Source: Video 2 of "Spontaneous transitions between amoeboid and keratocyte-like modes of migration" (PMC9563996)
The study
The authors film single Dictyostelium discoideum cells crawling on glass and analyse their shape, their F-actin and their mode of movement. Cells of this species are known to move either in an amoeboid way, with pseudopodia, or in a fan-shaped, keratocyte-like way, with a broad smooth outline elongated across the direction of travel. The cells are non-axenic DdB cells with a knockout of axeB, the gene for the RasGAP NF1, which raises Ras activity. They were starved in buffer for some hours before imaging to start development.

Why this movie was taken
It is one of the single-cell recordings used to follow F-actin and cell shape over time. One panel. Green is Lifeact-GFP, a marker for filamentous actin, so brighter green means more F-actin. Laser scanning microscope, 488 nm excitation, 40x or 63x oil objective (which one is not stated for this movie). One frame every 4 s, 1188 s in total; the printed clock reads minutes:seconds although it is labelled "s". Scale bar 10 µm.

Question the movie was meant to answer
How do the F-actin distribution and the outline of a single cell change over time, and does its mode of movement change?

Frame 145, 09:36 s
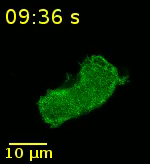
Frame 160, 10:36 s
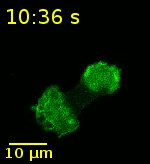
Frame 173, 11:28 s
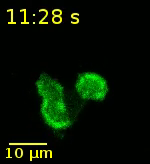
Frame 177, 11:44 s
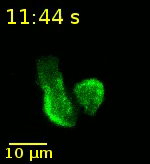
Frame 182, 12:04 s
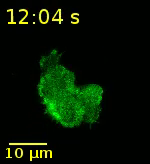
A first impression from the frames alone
Two reversible mid-cell F-actin clearings split the cell into two actin domains without visible division. Seen: F-actin clears from the flanks inward, leaving two rounded domains joined by dim, several-micrometre-wide cytoplasm. The first pair rejoins by about 12:32; after the second split one domain shrinks away by 15:56. No F-actin ring marks the waist. Inference: a local shutdown of the actin-assembly state creates two semi-independent fronts in one cell, an aborted cytofission. Known: wave-driven cytofission occurs in Dictyostelium, but the repeated reversal in one cell is worth following.

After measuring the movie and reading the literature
Actin wave splits in two, then heals
In one crawling Dictyostelium cell, the actin-rich sheet covering its underside twice breaks into two patches joined by a dim but broad part of the cell, and each time the cell ends up with a single patch again.

What cannot be tested comes first. The files carry only Lifeact in one optical plane, so the cause of the splits, membrane continuity and any role of myosin are open. The paper on wave-driven fission (Flemming 2020) could not be read.

What is seen: after about 7 minutes this NF1-null Dictyostelium cell has one large F-actin wave on its underside. Twice, in this one cell, the wave breaks into two bright domains joined by dim cytoplasm, at 616-704 s and 836-948 s, nearly independent of threshold. The bridge is about five times dimmer than the domains. The outline stays one object in every frame at five thresholds, and the bridge remains 5-7 µm wide.

In both splits most of the actin clearing comes before most of the narrowing. In the first, bright actin at the waist falls from 8.7 to 4.7 µm while the cell there goes only from 10.1 to 9.0 µm; in the second the clearing is mainly from one flank. The end of the clearing does overlap with narrowing, so contraction may take part. The bridge edge shows no F-actin rim, and the bridge is dimmer than the interior of the same cell in its amoeboid phase, so slight lifting off the glass is possible.

The first pair fuses from about 708 s. After the second split the lower domain shrinks and the gap closes together, ending by about 956-960 s, so dying out and being drawn back cannot be told apart. Of 4 other movies opened, one (Video 3) has a clear split with loss of the smaller piece; Video 1 has a weaker dumbbell; Video 7 has none before collapse; the short Video 6 has none. In all, 3 clear splits in 2 cells. Cell size does not explain them: the Video 3 cell is small and the Video 6 fan is large.

The best reading is local loss of the high-actin wave state that cuts an unstable wave in two. "Aborted cytofission" is not shown, since the neck stays broad.

Little is new. The source describes this interval as breakup of the wave area, and its Figure 3D seems to plot the first split, although the image series skips both. Older work, opened here, says Dictyostelium actin waves split into two and fuse. What remains is a timed description of two reversible splits in one motile cell: a new case of a known kind, of modest interest.

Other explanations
1. Aborted wave-driven cytofission: about 18% as the better description, and compatible with the best explanation. For: two opposed domains, waist from 10 to about 6 µm, overlap of narrowing with the last clearing. Against: the neck stays at 5-7 µm, and in split 1 the separation falls throughout, from 15.5 to 9.6 µm. A size argument does not hold: fan-state area is 256 µm2 here, but the clear Video 3 split is in a 185 µm2 cell and Video 6, at about 285 µm2, has none. Needed and not available: membrane, myosin II or cortexillin.
2. Middle lifting from the glass or focal plane: 5-10% as a contributor. For: single plane, bridge dimmer than amoeboid interior. Against: uniform bridge with a clear outline. Needed: z-stack.
3. Mitotic cytokinesis: about 2%. Against: two rounds within 4 min with rejoining. Needed: nuclear marker.
4. Two touching cells: about 1%. Against: one body throughout, one small amoeboid cell before and after (supplied frames).
5. Bleaching, drift or display: about 1%. Bright area recovers.
(Items 1 and 2 overlap with the best explanation, so the figures do not sum to 100.)

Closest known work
Nearest, opened at passages: PMC3199247, 2011. Actin waves "expand, split into two, or fuse" in PTEN-null as in wild-type cells, and lateral PTEN entry opens the wave from one side. Same: splitting and fusing of actin territories in one cell. Differs: recovery from actin depolymerization, not spontaneous waves in a starved NF1-null cell; waisting of the cell was not described in the passages read.
PMC2851664 (opened at passages), 2010: "Waves can fuse or they may split into two", in a cell with negligible net movement.
PMC9563996 (source, opened): "breakup of the wave area" for this very cell.
Flemming et al. 2020 PNAS, wave-driven fission: not found in the open search, NOT read; known only through the source and PMC10332813 (opened at passages). It may already show failed or reversible attempts.
PMC8666840 (opened at passages): fan, oscillatory, amoeboid modes; no splitting in the passages read.
PMC12824319 (opened at passages): giant cells; no wave splitting in the passages read.
Left as new: only the timed description of two reversible splits with a 5-7 µm bridge in one motile NF1-null cell.

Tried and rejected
Visible separation: none at five thresholds. F-actin rim: edge dimmer than core. Furrow first: most clearing precedes most narrowing, but the last stage overlaps. Repeated or spliced frames: none. Automatic cross-movie rate: rejected, the detector also finds pseudopod patches. Cell size as the cause: rejected, Videos 3 and 6 speak against it. Not run: order and neck width in Video 3; simulation movies.

